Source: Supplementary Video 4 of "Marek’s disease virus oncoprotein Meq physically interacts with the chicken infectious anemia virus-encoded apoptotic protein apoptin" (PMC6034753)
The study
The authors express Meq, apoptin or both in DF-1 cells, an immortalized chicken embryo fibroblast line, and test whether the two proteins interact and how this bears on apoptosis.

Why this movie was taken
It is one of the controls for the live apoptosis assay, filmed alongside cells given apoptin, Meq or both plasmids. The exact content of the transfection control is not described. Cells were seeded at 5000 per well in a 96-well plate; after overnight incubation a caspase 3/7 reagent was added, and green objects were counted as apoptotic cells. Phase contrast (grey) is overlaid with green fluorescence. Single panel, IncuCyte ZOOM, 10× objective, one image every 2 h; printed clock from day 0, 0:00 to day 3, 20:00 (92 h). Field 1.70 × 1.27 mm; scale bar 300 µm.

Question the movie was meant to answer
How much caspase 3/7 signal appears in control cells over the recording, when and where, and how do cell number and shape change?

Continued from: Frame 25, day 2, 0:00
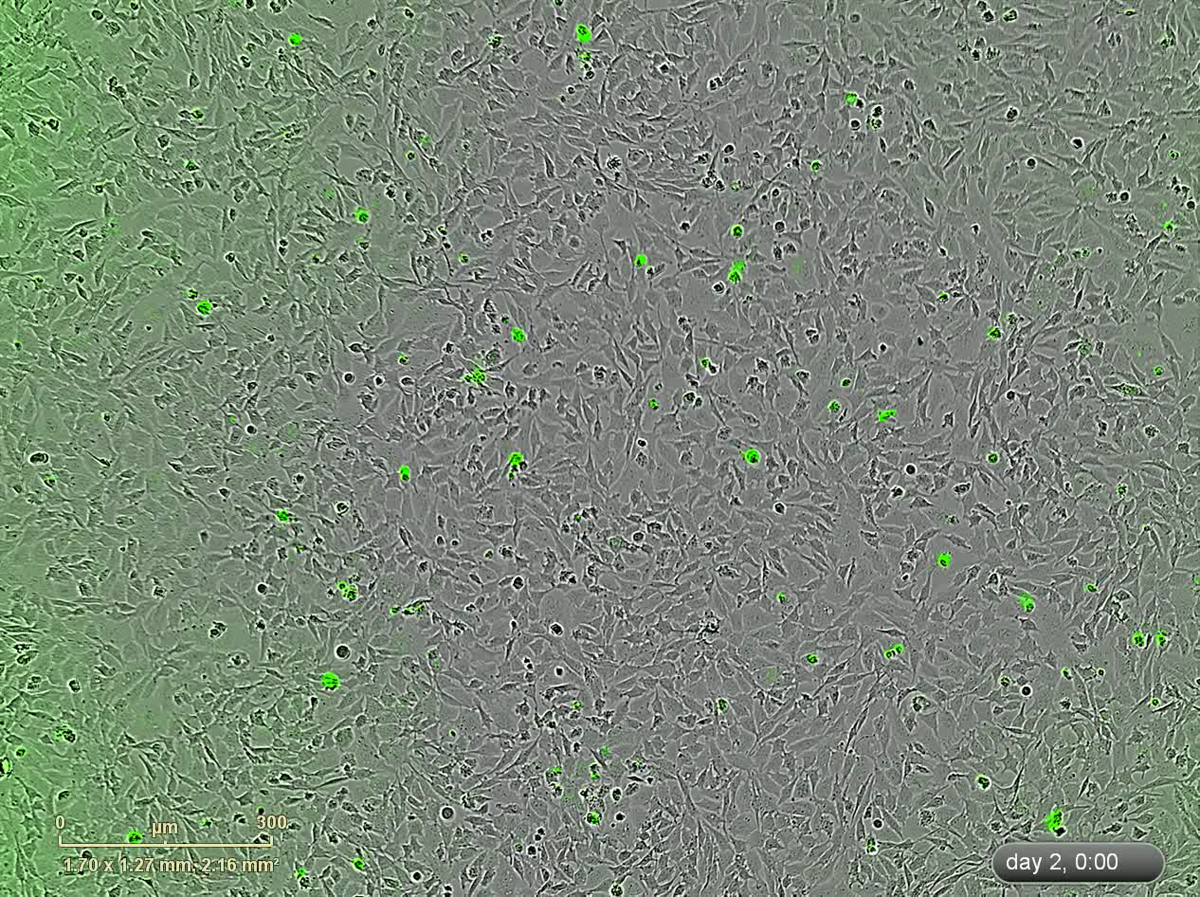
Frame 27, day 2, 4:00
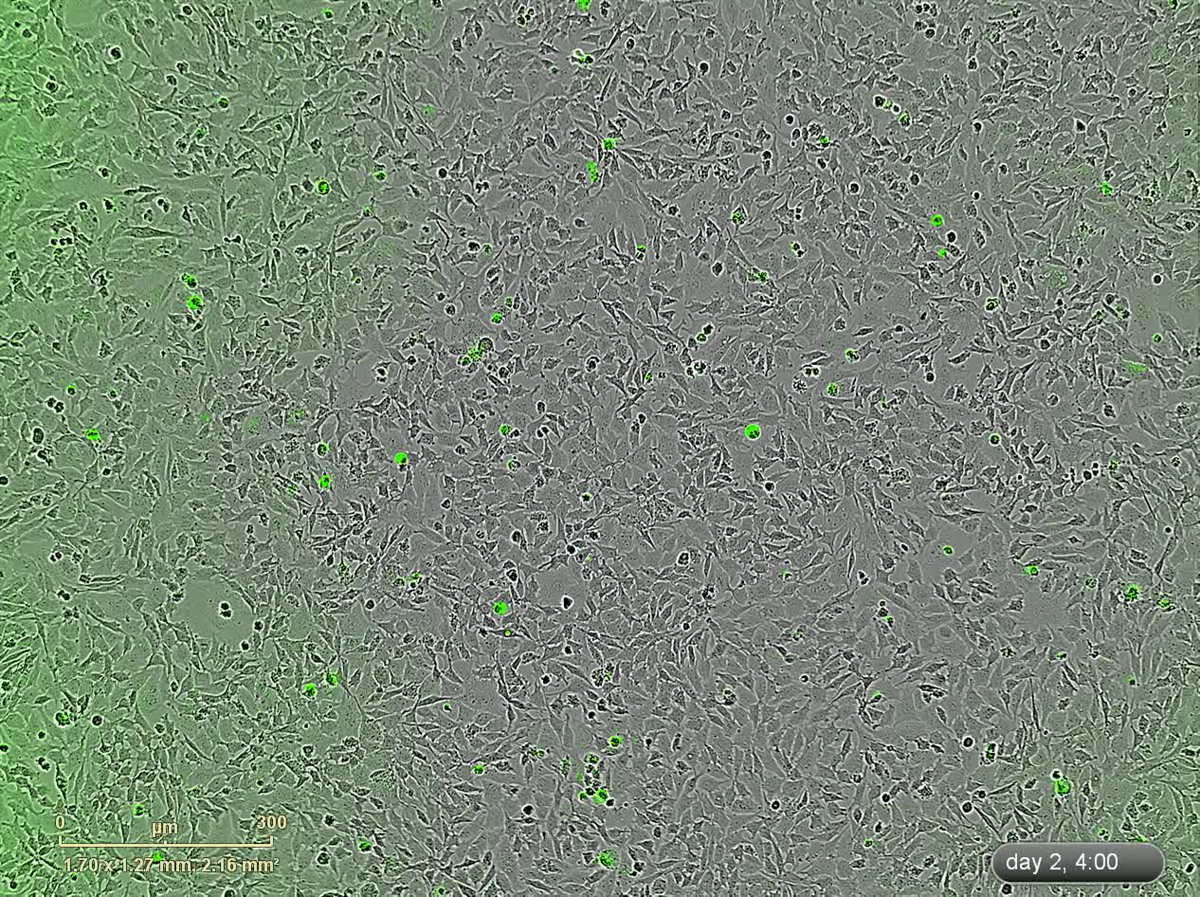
Apoptosis continues as cell-by-cell turnover, still with about 60 caspase-positive spots but with less bright signal, and one case shows its order. Above mid-field, a rounded, knobbly cell is negative at 0:00, strongly positive at 2:00, and by 4:00 only a smaller remnant is left; a granular neighbour a short distance away also turns positive by 2:00 and stays so. Contraction and blebbing were therefore visible before detectable caspase 3/7 signal, although low-level activity could have come first. This pace is not universal: two bright cells nearer mid-field stay positive throughout. The lower-middle cluster gains fresh positive cells, so its earlier thinning was not the end of death there.

Between 2:00 and 4:00 many living fibroblasts also look shorter and more jagged. This may be mild, shared actomyosin contraction, though a softer focus at 0:00 makes the change look larger; most remain attached and negative. In the lower-left region, small rounded, negative cells sit on a smooth area, two touching ones at 4:00, either new daughters or a fragmenting cell. The area itself may be bare plastic or a very flat cell.

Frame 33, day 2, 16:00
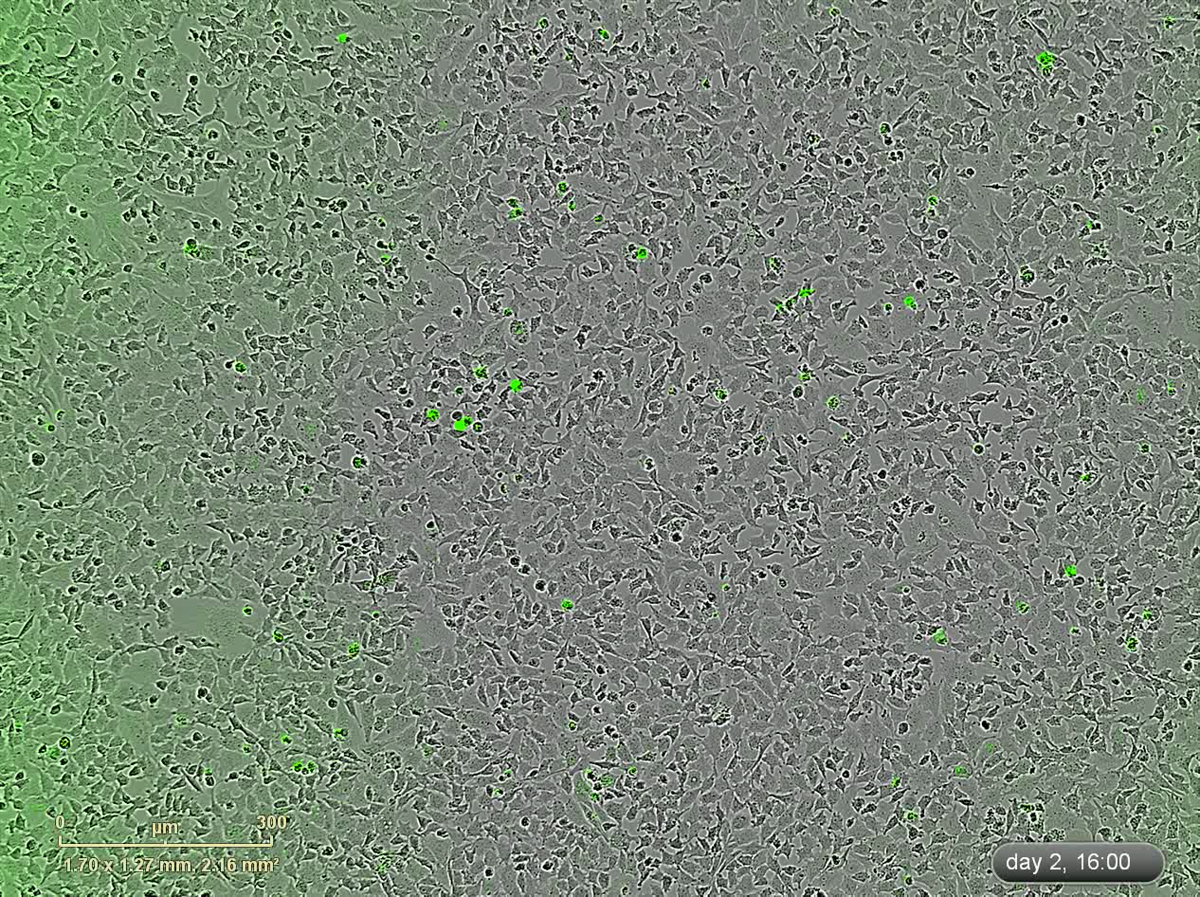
The fibroblasts gradually pack into shorter, blunter, more angular cells, while apoptosis stays at 50 to 60 caspase-positive spots that are on the whole dimmer and smaller. Spindles with long processes become scarce over the 12 h, most clearly after 8:00. Division into limited space would explain this, but the narrow gaps opening between some cells, especially right of mid-field, suggest that process retraction contributes; ageing medium could promote it. Most of the reshaped cells remain caspase-negative.

Individual deaths last for different times. Near the upper-right corner, a still-elongated cell turns positive by 6:00, rounds and brightens by 10:00 as a second cell beside it lights up, and the site is still bright at 16:00. Left of mid-field, the granular remnant of the day 1, 22:00 clump stays weakly positive all this time, and by 14:00 two bright sites appear near it; one then separates into several spots. Shared local stress is likelier than contagion, given how long the neighbours stayed dark.

On the lower-left smooth area, the two touching cells do not respread: one remains at 6:00, and a positive cell sits at the edge by 12:00. That favours death over new daughters, though identity is uncertain.

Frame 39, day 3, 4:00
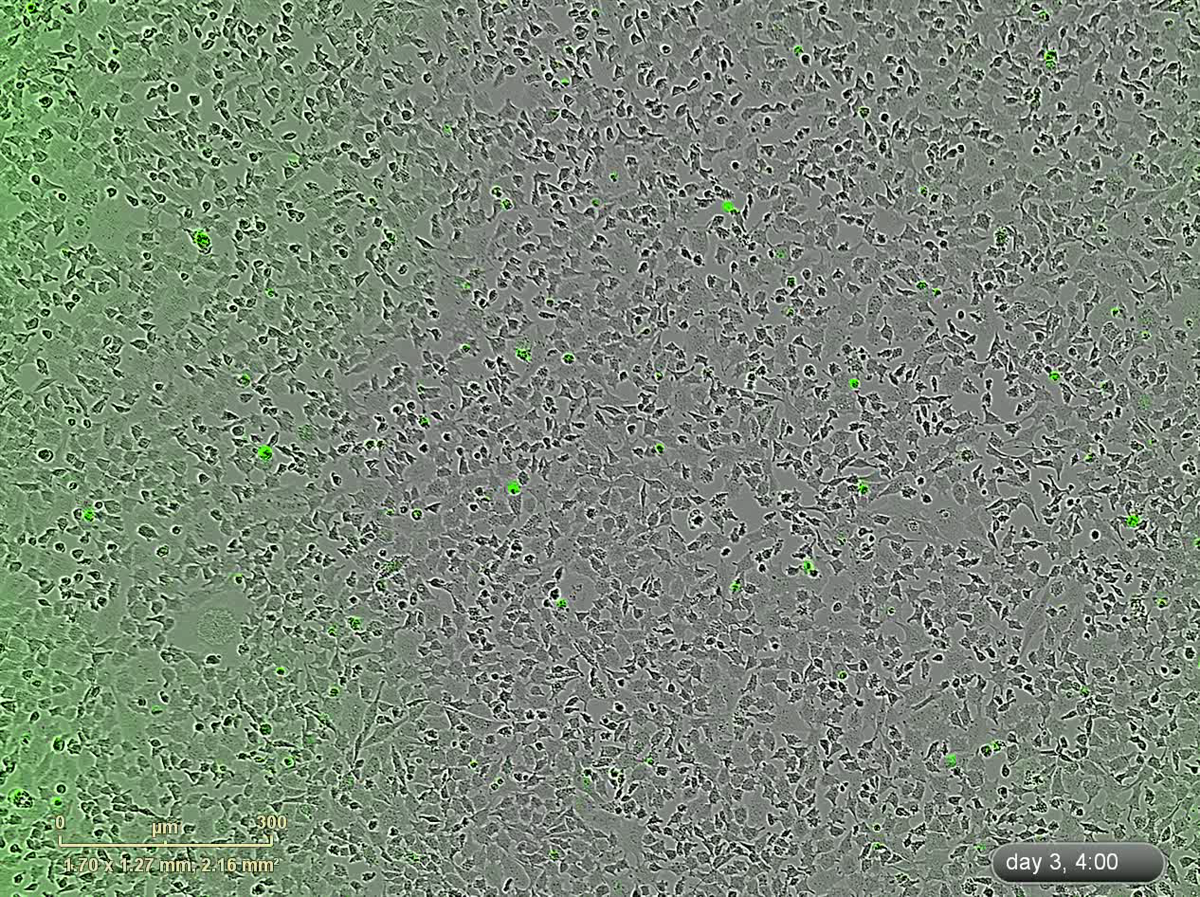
The fibroblasts keep shortening and rounding, but executioner caspase activity does not rise with them; positives drift down, from nearly 60 to between 35 and 50 spots. Over 12 h more cells become small, blunt and dark-edged, most clearly toward the left side, and the spaces between them widen. Crowding alone would not open those spaces, so weaker adhesion and process retraction now look likelier contributors. The study's negative-control well, which never shows reporter signal, rounds up as well by this time, and at least as strongly, so a culture-wide cause such as ageing medium is likelier than transfection or the dye.

Individual deaths still differ in pace. A cell in the lower-left region is bright at 18:00 and faint by 20:00; another nearby stays bright from 22:00 to 2:00, then fades to a small spot. The clump left of mid-field dwindles to one bright cell, which is gone or faint by 2:00, with only a few other positives nearby.

In the lower-left smooth area a granular disc about 60 µm across becomes clear, so the area is probably occupied by one very large, thin cell, perhaps senescent or polyploid. The disc is too wide for an ordinary nucleus and is more likely the organelle-rich centre around it. Fainter granular texture in the same place on day 1 suggests the cell was there long before.

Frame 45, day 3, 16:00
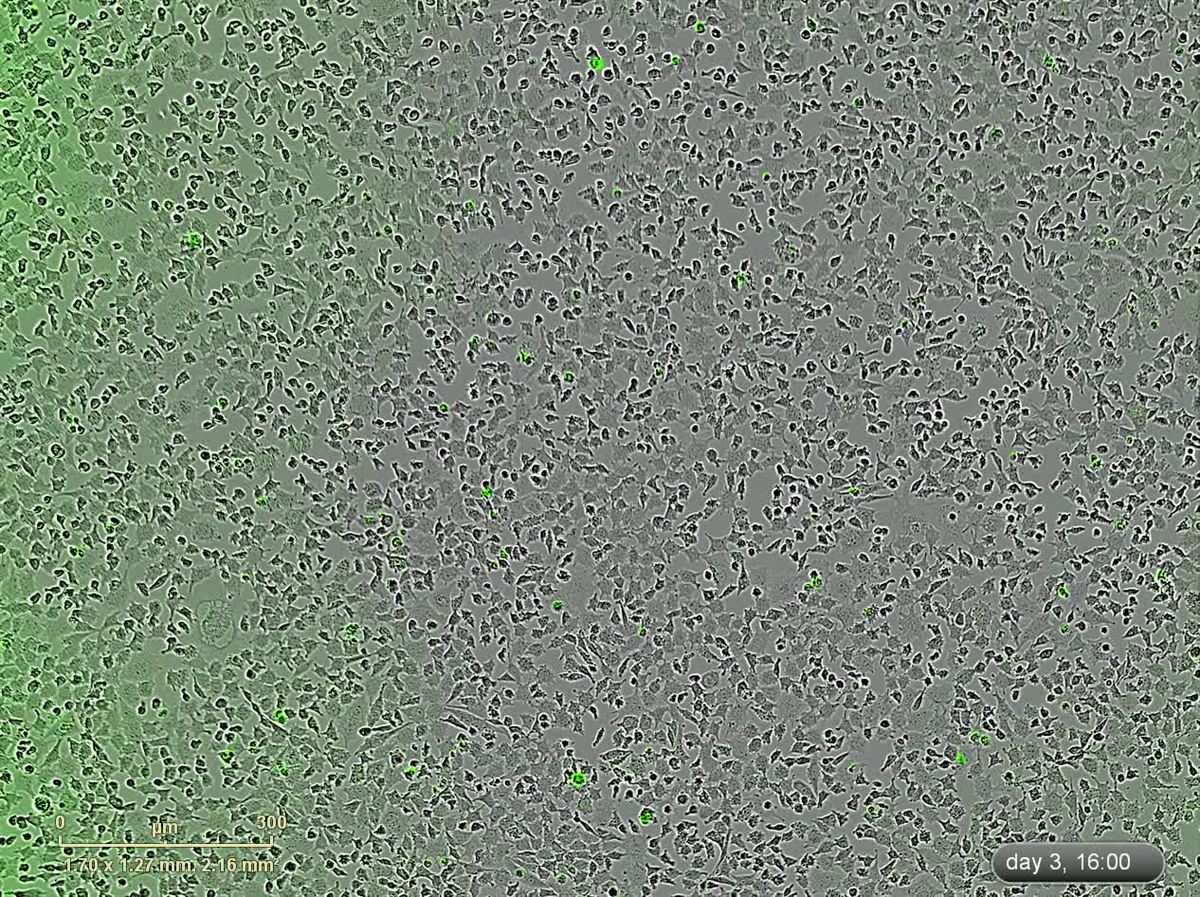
The fibroblasts continue to lose spread area while apoptosis stays scattered and low. Over 12 h more attached cells become small, rounded and dark-edged, and the clear spaces between them widen, most clearly in the upper-left region and right of mid-field. Weaker adhesion with actomyosin contraction probably drives this, perhaps as nutrients run down or acid builds up. Some cell loss may contribute, but retraction alone opens gaps. Most contracted cells remain caspase-negative, and positives fluctuate between about 30 and 45 spots, fewer and dimmer than on day 2.

Individual deaths still run at different speeds. In the left part of the field, one bright cell shrinks to a small spot by 8:00, whereas another nearer mid-field stays positive until at least 12:00, and a granular one in the upper-left region stays positive for all 12 h, dimming late. Near the bottom centre, one cell is positive from 10:00 to 16:00 and a second lights up nearby by 14:00.

The lower-left giant cell keeps its granular disc, supporting that reading; a similar smooth area right of mid-field may hold another.

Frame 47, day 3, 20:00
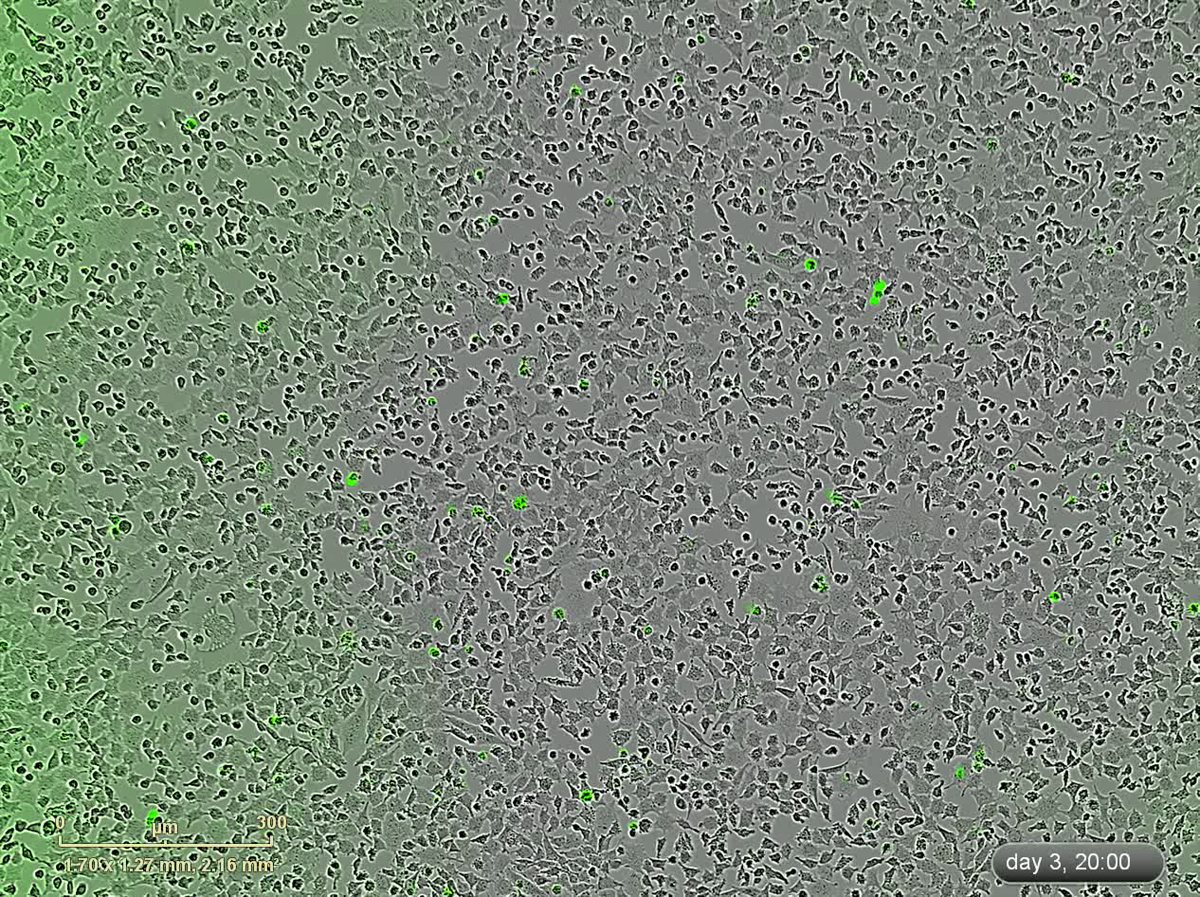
Apoptosis is still scattered turnover as the recording ends, with about 50 caspase-positive spots, slightly more than at 16:00 but no late surge. Right of mid-field, a site with no clear signal at 16:00 has a small positive spot by 18:00 and a large, elongated, apparently double one by 20:00. Two touching cells or one fragmenting cell could produce this, while most neighbours stay negative. Others are finishing: the bright cell near the top dwindles, and the granular one in the upper-left region is faint by 20:00, as degrading or dispersing DNA would explain. The bottom-centre cell stays bright, now for about 10 h, while its neighbour fades.

The living fibroblasts remain small and blunt with gaps between them, showing little further net change, and both smooth areas thought to hold giant cells persist.

Across the recording, this control therefore combines extensive crowding and late contraction with limited executioner caspase activity, which rose through day 1, was strongest near its end and then declined while the cells rounded. Cumulative death probably exceeds any single count, because dying cells lose their signal.

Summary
DF-1 fibroblasts crawl, adhere and divide while caspases 3 and 7 stay inactive until a cell commits to apoptosis; the reporter then marks its DNA. From day 0, 0:00 to 14:00, loose islands of cells spread into a network of spindles, with no caspase signal, but probably also no reporter yet. Between 14:00 and 16:00 the even background glow jumped, the cells retracted together and the first two clear positives appeared. This fits reagent addition, with handling rather than dye causing the contraction, because the negative-control well contracted too without any rise in glow. Within 2 h many were re-spreading, and by day 1, 4:00 they formed a nearly continuous sheet. Positive spots rose to about 35 by then and to a peak of about 65 between day 1, 18:00 and 22:00. They stayed near 60 until day 2, 16:00 while dimming, then fell to 30 to 50. Some dying cells faded within 2 to 4 h; others left positive granular remains for 20 h or more. Division probably outpaced losses through day 1. From about day 2, 8:00, the fibroblasts became shorter and blunter, and by day 3 many were small and rounded with widening gaps, probably through weaker adhesion and actomyosin contraction. Most stayed caspase-negative.

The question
The movie answers this partly. Caspase 3/7 signal cannot be judged before about 16:00 on day 0. It then climbs through day 1 (about 10 spots at 18:00, 35 at day 1, 4:00, 65 at 18:00), is strongest near day 1, 22:00, and declines: total positive area halves by day 2, 16:00 and stays low on day 3. It is scattered across the field with small transient clusters. Counted the same way, one field per well, the apoptin well has about 85 spots at day 2, 12:00 and 76 at the end, against 57 and 49 here, and the other reporter control about 31 and 19. So this control is lower than apoptin late on, but not free of apoptosis. Cell number clearly rises through day 1 and probably into day 2; later change is uncertain because retraction opens gaps. Shape goes from angular to spindle, then to packed and finally small and rounded. Fading cells hide cumulative death, reporter depletion could contribute to the decline, and the control's content is not described. Vesicle-filled cells are common here and rare in the other two controls, which fits a transfected well.

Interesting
1. The fibroblasts shrink and round late while the caspase signal falls. The negative-control well rounds at least as strongly, so neither transfection nor the dye is needed. Adhesion loss in exhausted or acidified medium is the leading guess; caspase-independent injury is possible. The mismatch is fairly certain, the cause is not. Refresh the medium or buffer its pH, and add a membrane-integrity dye.

2. Very large, thin cells seem to occupy smooth areas in the lower left and right of mid-field, the first with a granular disc about 60 µm wide that is probably the organelle-rich centre around its nucleus. They could be polyploid or senescent cells, which would matter in an immortalized line. Confidence is moderate for the first, low for the second. Stain DNA, membrane and senescence-associated β-galactosidase.

3. Caspase-positive cells sometimes cluster, as in the lower left at day 1, 18:00 and left of mid-field at day 2, 16:00, without an advancing front. They could be related cells dying together, locally stressed cells or gathered corpses. Confidence in non-random clustering is low. Test spatial statistics against cell density, and track nuclear-labelled lineages every 5 to 10 min.

